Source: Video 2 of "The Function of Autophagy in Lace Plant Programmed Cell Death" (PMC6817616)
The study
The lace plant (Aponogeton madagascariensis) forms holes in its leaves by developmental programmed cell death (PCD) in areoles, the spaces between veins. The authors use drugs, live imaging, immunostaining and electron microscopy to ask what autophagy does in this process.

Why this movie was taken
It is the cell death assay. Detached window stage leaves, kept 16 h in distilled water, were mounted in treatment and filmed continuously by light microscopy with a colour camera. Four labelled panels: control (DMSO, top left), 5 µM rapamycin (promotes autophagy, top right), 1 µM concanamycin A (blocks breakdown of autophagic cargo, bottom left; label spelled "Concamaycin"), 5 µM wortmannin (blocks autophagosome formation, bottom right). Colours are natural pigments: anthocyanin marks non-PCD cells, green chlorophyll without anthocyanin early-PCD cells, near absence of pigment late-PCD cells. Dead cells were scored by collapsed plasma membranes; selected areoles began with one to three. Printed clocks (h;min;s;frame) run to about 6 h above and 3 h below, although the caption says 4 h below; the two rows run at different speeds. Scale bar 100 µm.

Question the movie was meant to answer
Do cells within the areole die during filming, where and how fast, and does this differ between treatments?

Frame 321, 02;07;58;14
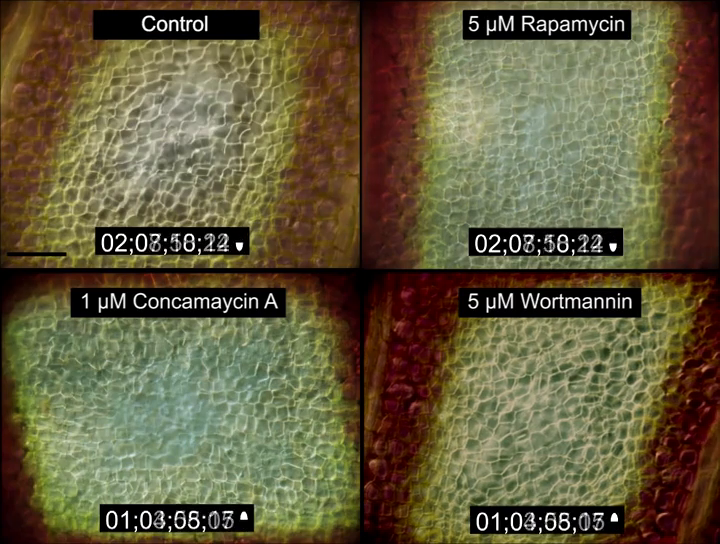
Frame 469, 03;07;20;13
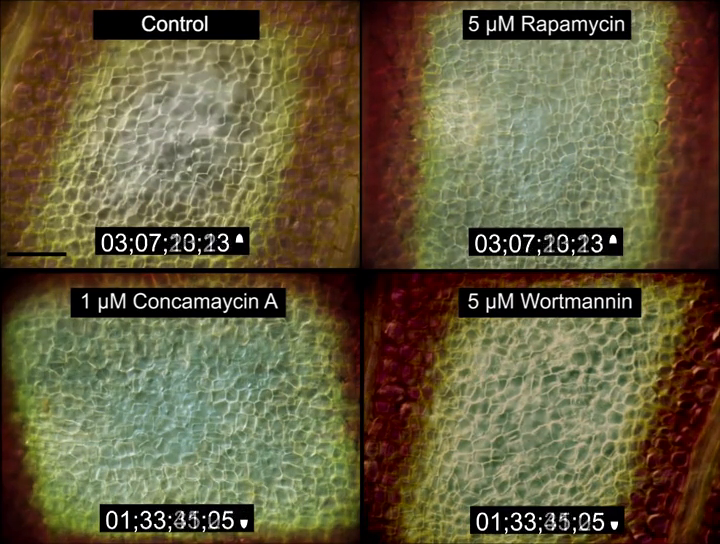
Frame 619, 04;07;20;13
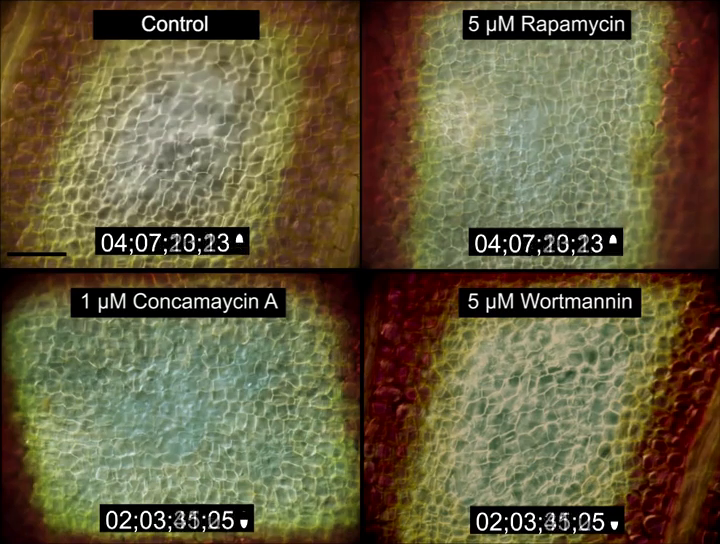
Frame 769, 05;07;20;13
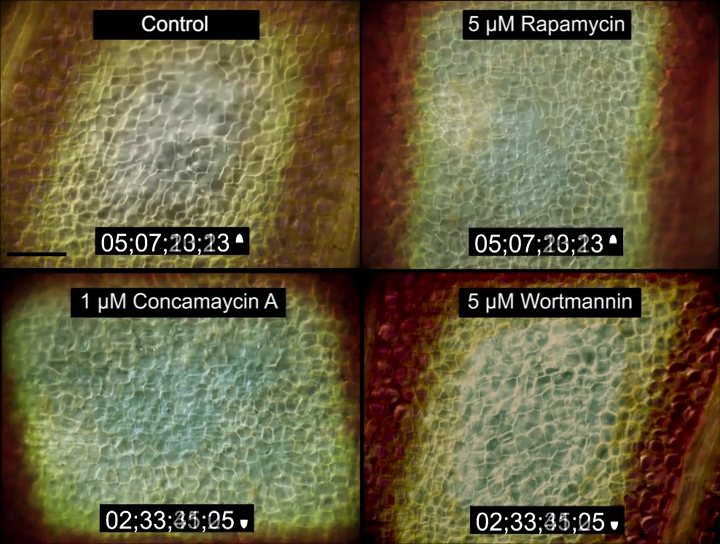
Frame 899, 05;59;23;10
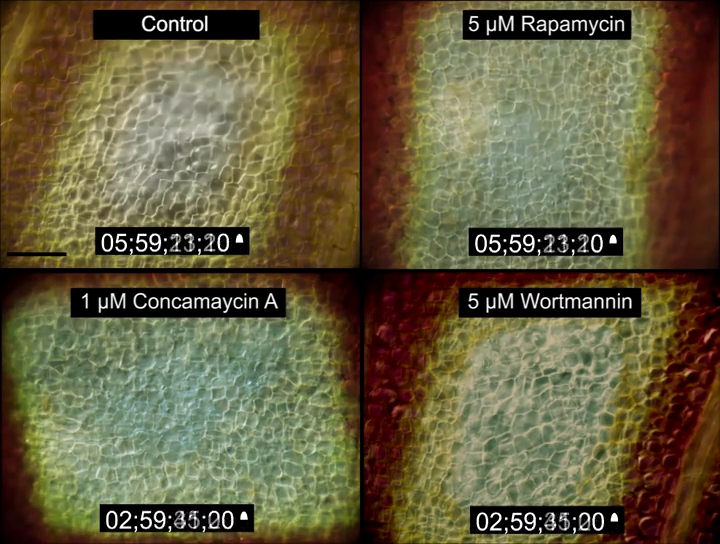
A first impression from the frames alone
The suspected collapse front halts at the chlorophyll-bearing cells and becomes a sharp edge. Seen: the creased, pale zone spreads quickly up to about frame 565 (about 1 h 50 min on that leaf's clock). Its edge then barely moves for over an hour, while the cells just outside stay plump and pigmented. A diffuse pigment gradient becomes a nearly step-like border. Inference: the drug may trigger failure only in cells past a threshold PCD stage, so blocking autophagosome formation, or another PI3-kinase step, would reveal a commitment boundary that the pigment gradient alone hides. Alternatives are loss of drug potency, uneven drug entry, or a pre-existing stage boundary that any treatment would reveal.

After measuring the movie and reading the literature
Death front stops, then its rim yellows
In one wortmannin-treated lace plant leaf, the wave of cell collapse stops where still-green cells begin, as expected from known developmental stages, and much of the later sharpening is the neighbouring standing cells turning yellower, which a second leaf shown in the paper does not obviously repeat.

Lace plant leaves make holes by killing cells in the centre of each areole. Red cells survive, green cells are early in the death programme, nearly colourless cells are close to death. The reader saw, in one wortmannin leaf, a collapse front that stops at green cells and a border that turns sharp.

What could not be tested: there is no viability dye, renewed drug, second time-lapse or general stress here, so the cause of the stop is inference.

The stop itself is real in this leaf. With tissue drift removed, change runs outward, reaches the final edge at about frames 443-515, and is low inside it from about frame 587; 13 of 14 sectors quieten. Cells just outside keep their outlines.

The sharpening has two causes. First the dead side pales, log green/blue falling from 0.394 to 0.285 by frame 587. Then, with the front still, the cells outside yellow, 0.447 to 0.614 by frame 875. A camera jump at frame 771 is part of this, but with jumps excised 14 of 14 sectors still gain. The gain is a ring that fades by about 30 px, roughly 50 µm.

Does the stop reveal a commitment boundary? Probably not. The edge lies at the foot of the initial pigment rise, although an exact pigment level is not established: with an edge drawn by texture, the flanks match or differ with the threshold. The control also shows an outward ring of change that fades in 15 of 22 sectors. The authors ended runs at 6 h or when late-stage cells had collapsed, and Figure 7A shows bounded dead zones in all four treatments. Early-stage cells are already described as fated to die, and take about 48 h from chlorophyll reduction to collapse. An hour's pause marks who is ready now, not who is committed. Loss of drug potency is not excluded.

The rim is the only part left over. Phenolic rings are known around dying tissue in detached lace plant leaves after 36-48 h. A yellow rim within about 1.5 h would be early. But it is one leaf: the second wortmannin leaf, at 4 h in Figure 7A, has no obvious rim, the control gives 1 of 22 sectors, and the other two panels none. Gradual optical change beside collapsed cells, or image adjustment, could contribute. Deciding tests: fixed white balance, phenolic and viability stains at 2-4 h, renewed wortmannin, and equally fast collapse without PI3-kinase inhibition.

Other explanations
1. Wortmannin-specific commitment boundary (the reader's main inference), about 10%. For: steepest step among the panels. Against: the control also slows; early-PCD cells are already fated to die, so the line marks readiness, not commitment; no autophagy-specific comparison.
2. Loss of drug potency, about 12%. For: wortmannin is unstable in water (established knowledge); drug was not renewed. Against: both flanks stop together and the control slows too. Not excluded.
3. Uneven drug entry, about 5%. Against: the border follows areole shape on both flanks and top.
4. Artefact. As cause of the halt, under 5%. As part of the sharpening, yes: the jump at 771 adds about +0.04, and gradual lamp, focus or authors' brightness adjustments cannot be wholly excluded; against a global cause, the gain is a ring and the dead core is the reference.
5. Rim geometry: areas were 0.94-0.98 of final at the start, so the rim expanded, which should dilute pigment. Thickness and light scatter next to collapsed cells were not measurable and remain open.

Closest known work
Nearest: PMC5486552 (Dauphinee 2017, opened by passages): detached window leaves formed a phenolic ring in the areole at about 36-48 h, strong with antioxidants and faint or incomplete otherwise, thought to isolate dying cells; mature holes have brown suberin rings. Same: a coloured ring around dying tissue. Left as new: a yellower ring within about 1.5 h in 1 wortmannin leaf, chemistry unknown.
PMC3466136 (Wertman 2012, opened by passages): stage zones, death from centre outward stopping 4-5 cells from veins, about 48 h from chlorophyll reduction to collapse. Covers the halt; no drug.
PMC6817616 (source, opened): same assay, death rates and end-point edges only.
PMC3118178 (opened by passages): death stops about five cells from vasculature.
PMC9934333 (opened by passages): whole-plant wortmannin raised anthocyanin and perforation number; no front imaging in the passages read.

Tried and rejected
Against my reading: the equal-pigment match (0.410 on both flanks) was circular, and with an independent texture edge it depended on threshold, so 'fixed pigment level' is withdrawn. The control rim arc seen by eye does not survive jump excision: 1 of 22 sectors gains more than 0.05, median -0.03, so it no longer counts as a repeat. The second wortmannin leaf has no obvious rim, so the rim's probability is lowered from 0.30 to 0.15.
Not usable: a start-versus-end crossover map was too patchy; a top-rim trace returned no pixels; concanamycin A and rapamycin did not complete a front, so cannot test the halt. Sectors behind labels or near the crop edge were dropped (10 of 24 in W, 2 of 24 in control). Two searches gave nothing closer.

